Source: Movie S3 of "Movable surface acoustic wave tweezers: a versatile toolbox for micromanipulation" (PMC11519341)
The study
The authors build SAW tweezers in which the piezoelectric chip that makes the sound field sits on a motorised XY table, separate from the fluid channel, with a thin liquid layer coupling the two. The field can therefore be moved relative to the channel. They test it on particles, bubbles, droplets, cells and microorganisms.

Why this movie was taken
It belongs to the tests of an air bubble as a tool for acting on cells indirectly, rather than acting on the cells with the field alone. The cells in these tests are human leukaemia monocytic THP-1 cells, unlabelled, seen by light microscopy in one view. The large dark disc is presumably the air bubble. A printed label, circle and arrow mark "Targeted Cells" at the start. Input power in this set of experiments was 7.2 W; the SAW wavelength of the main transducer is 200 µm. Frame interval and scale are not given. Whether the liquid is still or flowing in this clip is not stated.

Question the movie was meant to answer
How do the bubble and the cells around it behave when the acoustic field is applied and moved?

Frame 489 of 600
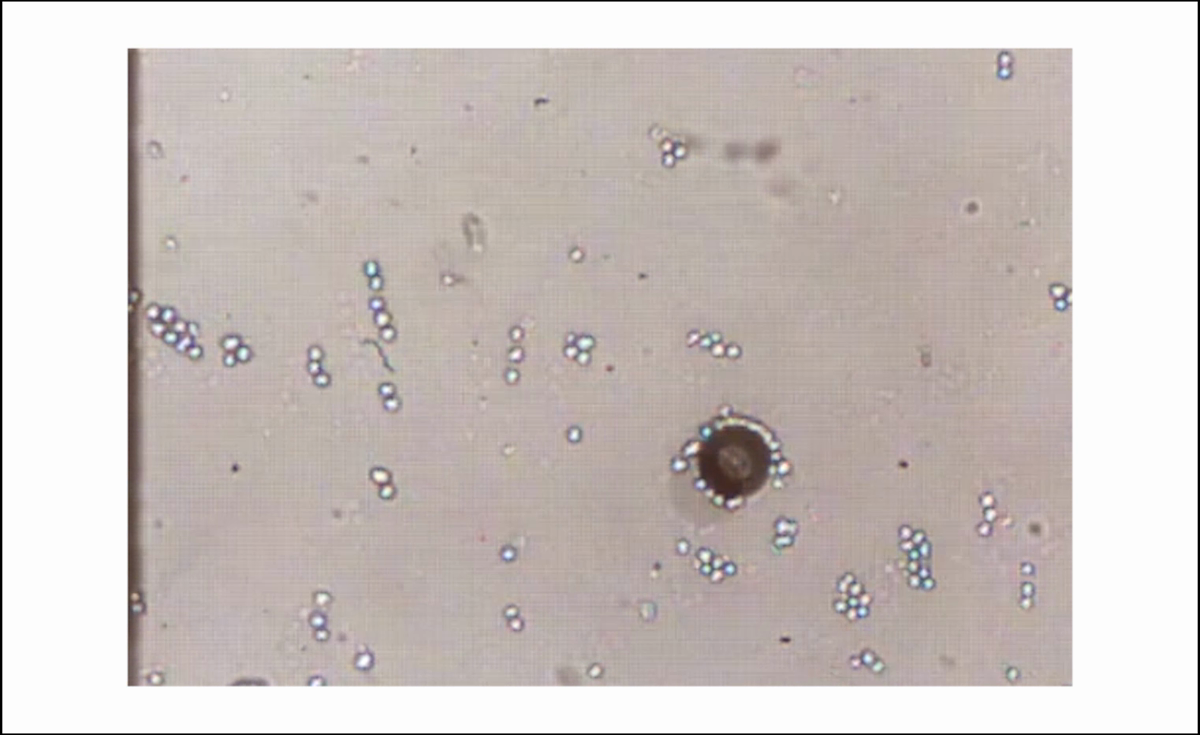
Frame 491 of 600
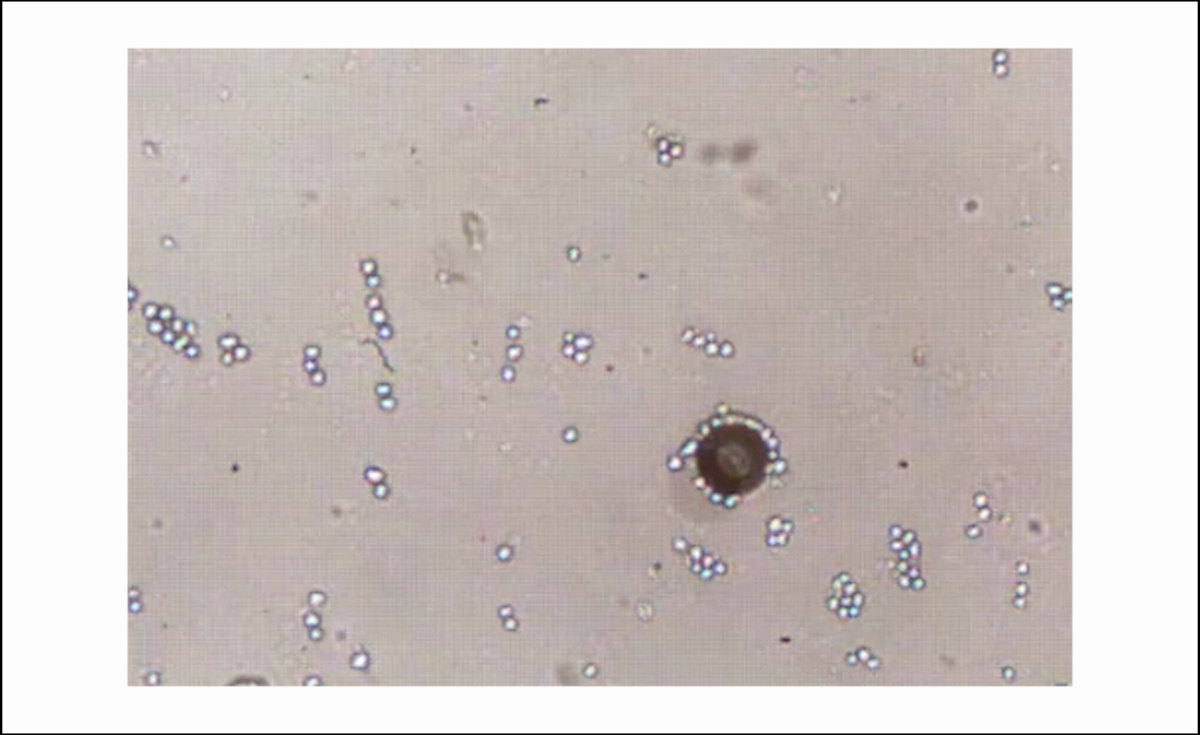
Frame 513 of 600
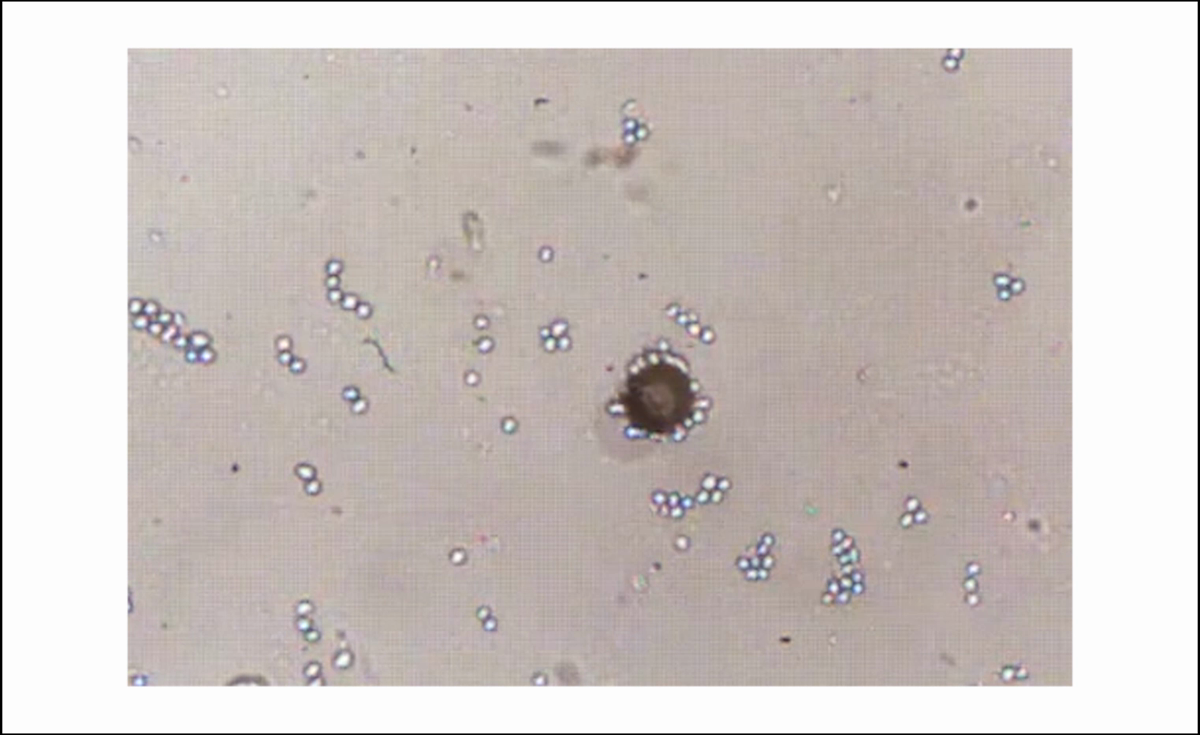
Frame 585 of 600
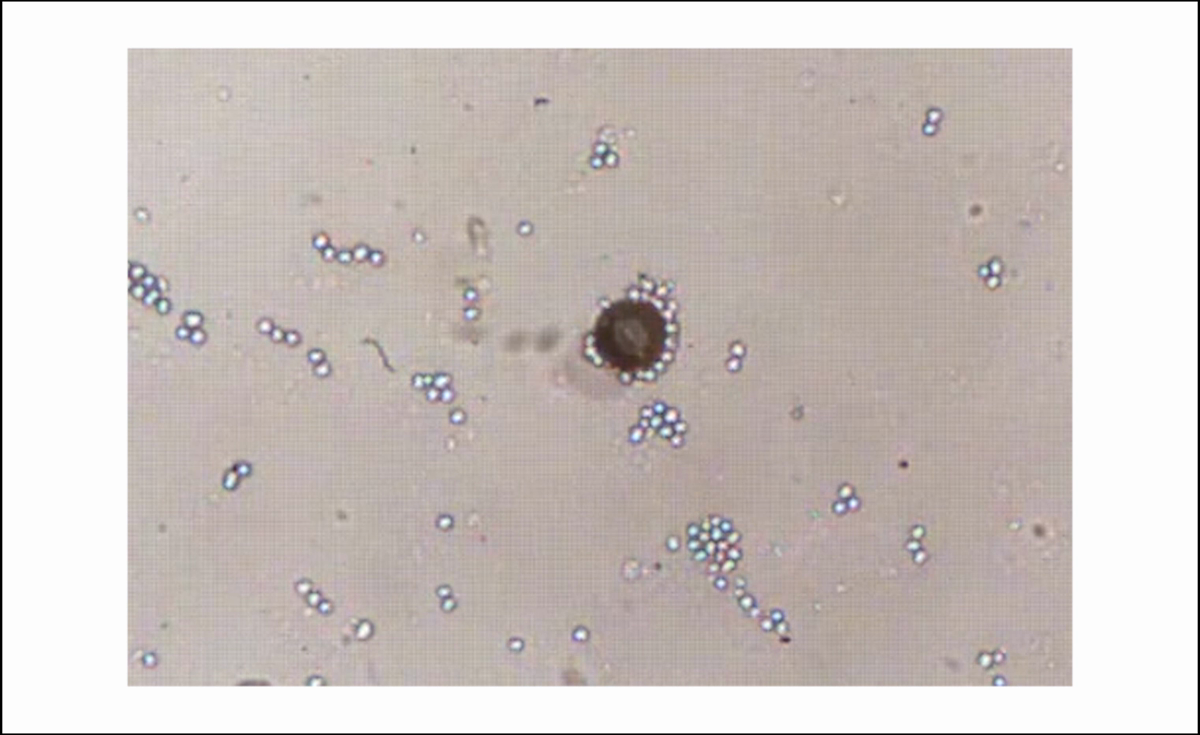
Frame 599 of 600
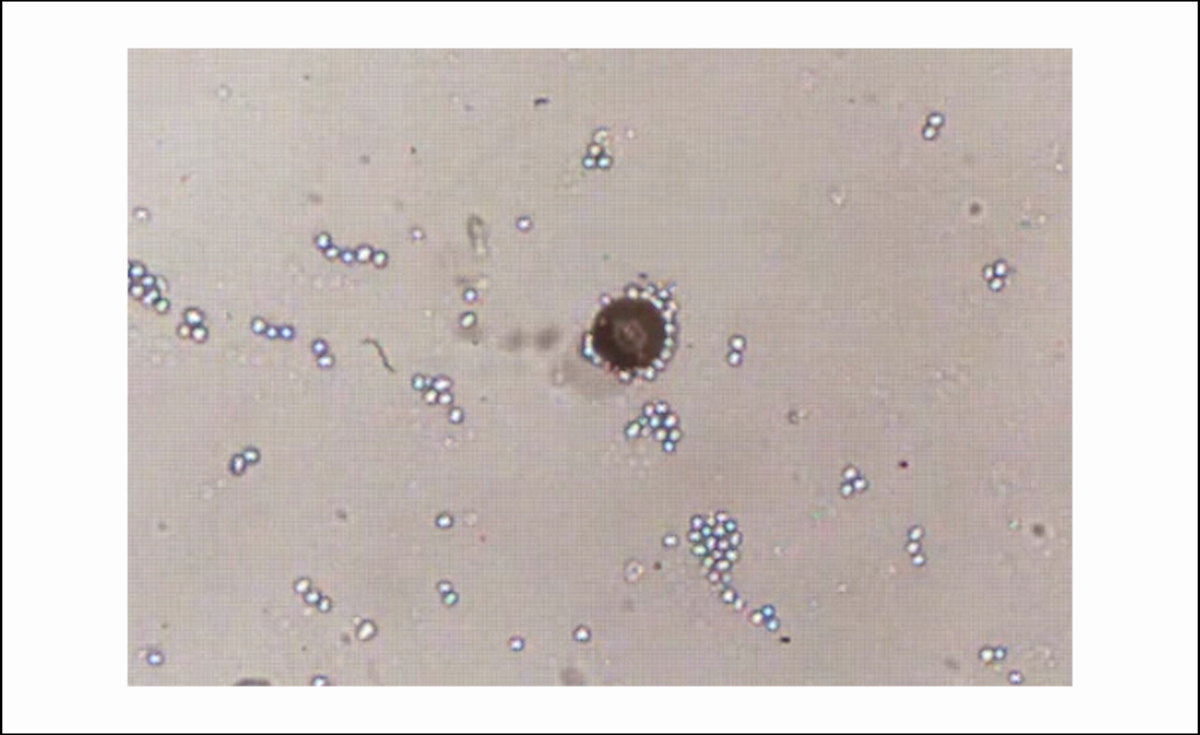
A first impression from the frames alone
Bubble and some free cells move in opposite directions during the same chip movement. While the blurred marks (presumed to be on the chip) descend by about 13 cell diameters, the top-right pair descends by roughly four and the trio above the bubble by about two to three. Over the same frames the bubble climbs by nearly three. Cells below the bubble, including the merging mass, shift slightly up. Passive wake or a shift of the whole channel would not give opposite signs without a bubble-driven cause. Inference: the moving field or its streaming draws material toward a band, or the bubble hops to a neighbouring trap while cells follow the field. A gas bubble driven far above its resonance and a cell can feel very different radiation forces, so decoupling is plausible. The notes recorded the bubble's reversal but not that upper free cells followed the chip.

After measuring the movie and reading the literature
Bubble slips backward while the sound field moves
During one fast downward move of the sound-producing chip, an air bubble and most cell groups ended slightly higher while a few cell groups ended lower; the periodic field probably slid past them all, though that cause was not proven.

The reader saw the air bubble rise while some THP-1 cells near the top descended during a downward chip movement. This is real, as one event. Between frames 549 and 585 the chip marks moved down 180 px, the bubble up 32.5 px, and the trio above it down 33-37 px. In-focus specks stayed still. A fainter set of features, presumably the channel, shifted down 5-9 px; the signs survive that correction. The marks very probably sit on the chip, because the dark bar and the marks start moving in the same frames.

The counts narrow the claim. Of 27 free-cell groups, 5 went down and 17 up after drift correction (9 and 14 raw). Most cells therefore ended on the same side as the bubble. Lower cells rising holds for 10 of 11 groups, but upper cells did not uniformly follow the chip, and the upper-lower split is not significant. No group moved more than 59 px.

Two tests of my preferred cause, trap slippage, came out against it: cell displacements did not fold onto a lattice (p = 0.26), and a simple sliding-trap model did not reproduce the bubble's path. Upward motions of the cells also peaked at scattered times. What favours slippage is the time course. The bubble first moved with the chip, stalled while the chip ran fast, then jumped backward as it slowed; 8 of 27 cell groups also went down and then up. Two bubble steps in the chip frame look like multiples of one spacing, which is only suggestive. I give slippage about 60%.

The main rival is that the bubble's scattered field reshapes traps nearby. Down-going groups were commoner close to the bubble, 3 of 6 against 1 of 15 far away (p = 0.05, one of several tests), though the trio and top-right pair were not close. Return flow from the bubble's rise is unlikely, since most down-movers descended before it jumped.

The paper gives the ingredients: passage to the next node when a particle is carried over an antinode, a limiting speed, and different forces on bubble and cells. It also says particles follow the field with only a delay, which fails here at high speed. Fig. 5c does not show the event; the supplement's figures could not be displayed. In S4, bubble and marks moved together where viewed. Movement, timing and counts are seen; the cause is untested. It is best taken as an ordinary, single case of objects outrun by a moving trap field.

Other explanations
1. Bubble-scattered field reshapes nearby traps, so near cells go another way (about 25% as main cause; compatible with slippage). For: after drift correction 3 of 6 groups within 160 px went down against 1 of 15 beyond 250 px; p = 0.05, not corrected for multiple testing; raw 4 of 6 against 3 of 15, p = 0.12. The supplement describes a local scattered field. Against: the trio is about 245 px away and the top-right pair about 390 px.
2. Opposite acoustic contrast as the direct cause (about 5%). Against: 17 of 27 cell groups went the same way as the bubble.
3. Streaming, wake or return flow (about 8%). Against return flow from the bubble's rise: nearly all down-movers descended mainly before the jump; one cluster near (325,290) moved more after it. No tracer beads, so not excluded.
4. Camera or channel shift, or marks not on the chip (about 2%): checks.

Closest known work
Nearest: PMC11519341 (source, opened): slip to the next node above a limiting speed, and different forces on bubble and cells. Left as new: only the measured opposite net displacement in one move.
PMC3706277 (opened, passages): particles of opposite acoustic contrast go opposite ways in a fixed standing wave; no moving field, no slip.
PMC7588430 (opened, passages): hopping between adjacent optical traps with size-dependent paths; simulation, fixed lattice, no sound.
PMC4930446 (abstract only): microbubbles transported by tunable SAW; no cells mentioned.

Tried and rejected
Raw template tracking stuck to the fixed dot pattern; replaced by background subtraction and linking. First mark track jumped to a fixed object after frame 562; replaced in a check. Structure factor of cell positions gave broad peaks, no clean lattice. Lattice folding failed (p = 0.26). Sinusoidal slip model failed. Scale uncertain: bubble stated as about 100 um, but the Fig. 5c bar suggests a larger one, so no step was converted to wavelengths. Automatic S4 mark track failed. Upper-versus-lower split not significant.

